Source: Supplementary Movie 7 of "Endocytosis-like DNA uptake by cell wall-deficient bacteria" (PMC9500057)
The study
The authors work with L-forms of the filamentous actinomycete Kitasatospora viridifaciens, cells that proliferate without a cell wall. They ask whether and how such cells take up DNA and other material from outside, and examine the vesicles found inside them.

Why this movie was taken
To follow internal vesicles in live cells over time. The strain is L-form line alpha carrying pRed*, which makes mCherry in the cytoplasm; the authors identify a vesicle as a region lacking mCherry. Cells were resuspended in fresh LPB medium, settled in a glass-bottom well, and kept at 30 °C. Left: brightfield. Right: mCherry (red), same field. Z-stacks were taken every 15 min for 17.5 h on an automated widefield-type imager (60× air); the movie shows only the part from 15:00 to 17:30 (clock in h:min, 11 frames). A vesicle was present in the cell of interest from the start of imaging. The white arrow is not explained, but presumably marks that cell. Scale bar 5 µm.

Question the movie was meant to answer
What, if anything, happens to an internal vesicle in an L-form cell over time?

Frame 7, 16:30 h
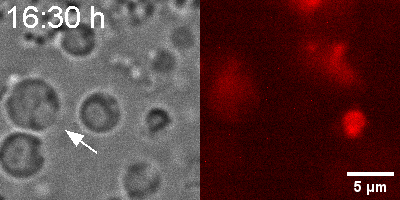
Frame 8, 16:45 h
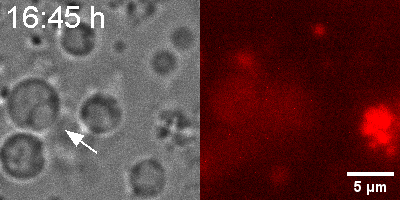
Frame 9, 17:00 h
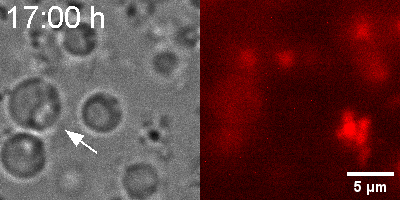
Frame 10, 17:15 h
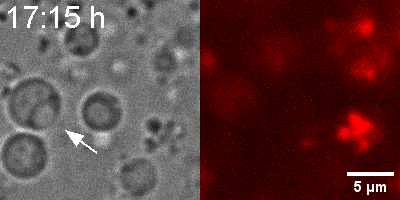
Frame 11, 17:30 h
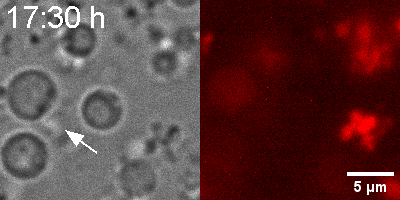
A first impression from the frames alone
A long-stable internal vesicle disappears within 15 min while the host cell stays closed. Seen: the vesicle boundary holds about 2.5 µm inside the edge from 15:00 to 17:15, then is absent at 17:30, when mCherry fills the cell evenly. The host is still round but slightly narrower (about 5.6 to 5.3 µm), flattened on the former vesicle side, with pale material just outside. Inference: the lumen was probably discharged or the vesicle expelled to the medium. Rupture into the cytoplasm would largely conserve volume, so it fits less well. The route itself falls between frames. If it repeats, material taken up in vesicles could be returned to the medium rather than delivered to the cytoplasm, which bears directly on the uptake question.

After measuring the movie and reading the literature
Bacterial inner bubble probably empties outward, not inward
When an internal bubble vanished from a wall-less bacterium, the cell shrank and flattened where the bubble had been, and one unarrowed neighbour was caught with an open notch where its own bubble had been, so the contents probably went back to the medium rather than into the cell as the authors propose; no dye followed the contents, so this is not proven.

What is missing comes first: nothing marks the vesicle's contents, one plane is shown, and frames are 15 min apart. Where the contents went is therefore inferred.

Wall-less Kitasatospora cells engulf medium into vesicles. The paper proposes that these break and release cargo into the cytoplasm, citing three movies in which a vesicle vanishes. The first reader suspected outward loss in Movie 7.

The disappearance is real: the vesicle is in every frame to 17:15 and gone at 17:30, and the mCherry exclusion goes with it. The host changes too. Its outline, steady at 24.5 ± 0.23 µm², falls to 21.9, along the vesicle axis, and the vesicle side ends about 0.3 µm inside the fitted circle. A nearby cell shows no such fall. Lumen released inside should leave volume unchanged. A rough ellipsoid loses about 12 µm³, against about 8 for the vesicle; the mismatch counts against an exact balance.

The clearest picture comes from a cell nobody arrowed. Its edge vesicle is enclosed until 16:15; at 16:30 there is an open notch at that site, then a flat face, then a round cell. That is what opening outward and resealing should look like. It is 1 of 4 events, and Movie 6 warns that debris can mimic a one-frame notch; this one lacks debris and lasts.

I then asked whether shrinkage goes with vesicle loss generally. In 4 of 4 losses the largest one-step area fall is the step of the loss, at every smoothing: 0 of 9, 0 of 9, 0 of 23 and 0 of 40 other steps match it. In Movie 5 mCherry also becomes about 12% more concentrated, opposite to dilution, although that cell was already shrinking. Movie 6 falls only 2-3%, more than its small vesicle explains, then recovers, so its route is undecided.

Vesicle-side flattening is clear only in the two Movie 7 cells, and my claim is limited to them. Fusion with the cell membrane, expulsion of an intact vesicle, or release of a pocket that was never sealed cannot be told apart; all are outward. Cause is untested.

The paper reports the loss but not the outward direction in what I read; Figs 2 and 4 show vesicles at the cell edge but no loss. The nearest work attributes surface dents in another wall-less bacterium to rupture of membrane-attached vesicles, from still images. What is new is the live before-and-after with shrinkage, and that it weakens the evidence for delivery into the cytoplasm. A lumen dye imaged every few seconds would decide.

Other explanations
(1) Rupture into the cytoplasm (authors' reading): about 12% for the Movie 7 arrowed cell. For: host stays closed, mCherry fills the site. Against: 11% area loss on the vesicle side; needs a separate rapid water loss. Open for Movie 6 (about 45%).
(2) The 'vesicle' was an open or nearly open pocket, or an external body lodged in the surface: about 25%, overlapping the best explanation because the contents also end outside. For: faint rim over it in 9 of 10 frames; 1 µm displacement of the cell. Against: continuous outline in all 10 frames; authors call it internal.
(3) Rolling or focus change: about 7%. A 1 µm roll of a 5.6 µm cell is about 20°, too little to hide it; the control cell shows no fall; authors state they checked z heights.
(4) Debris over the edge makes the neighbour's notch: about 10%. Movie 6 frame 48 shows such a one-frame notch with the vesicle kept. The Movie 7 notch has no bright debris at 16:30, decays over several frames, and the vesicle does not return.

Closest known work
PMC12912728 (opened; wall-less Gram-positive EM-P, eLife 2026): nearest. TEM/STED surface depressions attributed to partial collapse or complete rupture of intracellular vesicles attached to the cell membrane. Same: membrane-apposed vesicle opens and leaves a dent. Differs: another organism, inferred from still images. New here: before/after in the same live cells, area loss at the moment of vesicle loss, and its conflict with cytoplasmic delivery.
PMC10963365 (opened; same system): endocytosis-like hollow vesicles; daughter cells released by cell or vesicle membrane rupture. Differs: release of progeny.
PMC5123018 (opened), PMC3368840 (opened; Listeria L-forms): internal vesicles released when the mother cell bursts. Differs: mother is lost.
PMC7264237 (opened): a bacterial vacuole survives protoplast collapse.
PMC6023832 (opened; pancreatic acinar cells): endocytic vacuoles either rupture into the cytosol or fuse with the plasma membrane; the same two fates in a eukaryote.
No re-reading of these K. viridifaciens movies was found.

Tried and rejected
MCherry dilution as a test in Movie 7: too noisy; debris haze dominates frames 8-9. First mCherry ratios ignored the channel offset and were redone. Movie 5 mCherry in a brightfield outline was misregistered; red outline used. Pale patch outside as expelled lumen: similar debris is common. Notch alone: Movie 6 frame 48 shows a reversible one. Movie 6 as a confirmation of outward opening: the dip is real (0 of 40 other steps as large) but exceeds its vesicle and reverses. Earlier statement that Movie 5's brightfield step was not distinctive is corrected: it is the largest of 24 in a check, though only narrowly at some smoothings (-0.47 against -0.44).

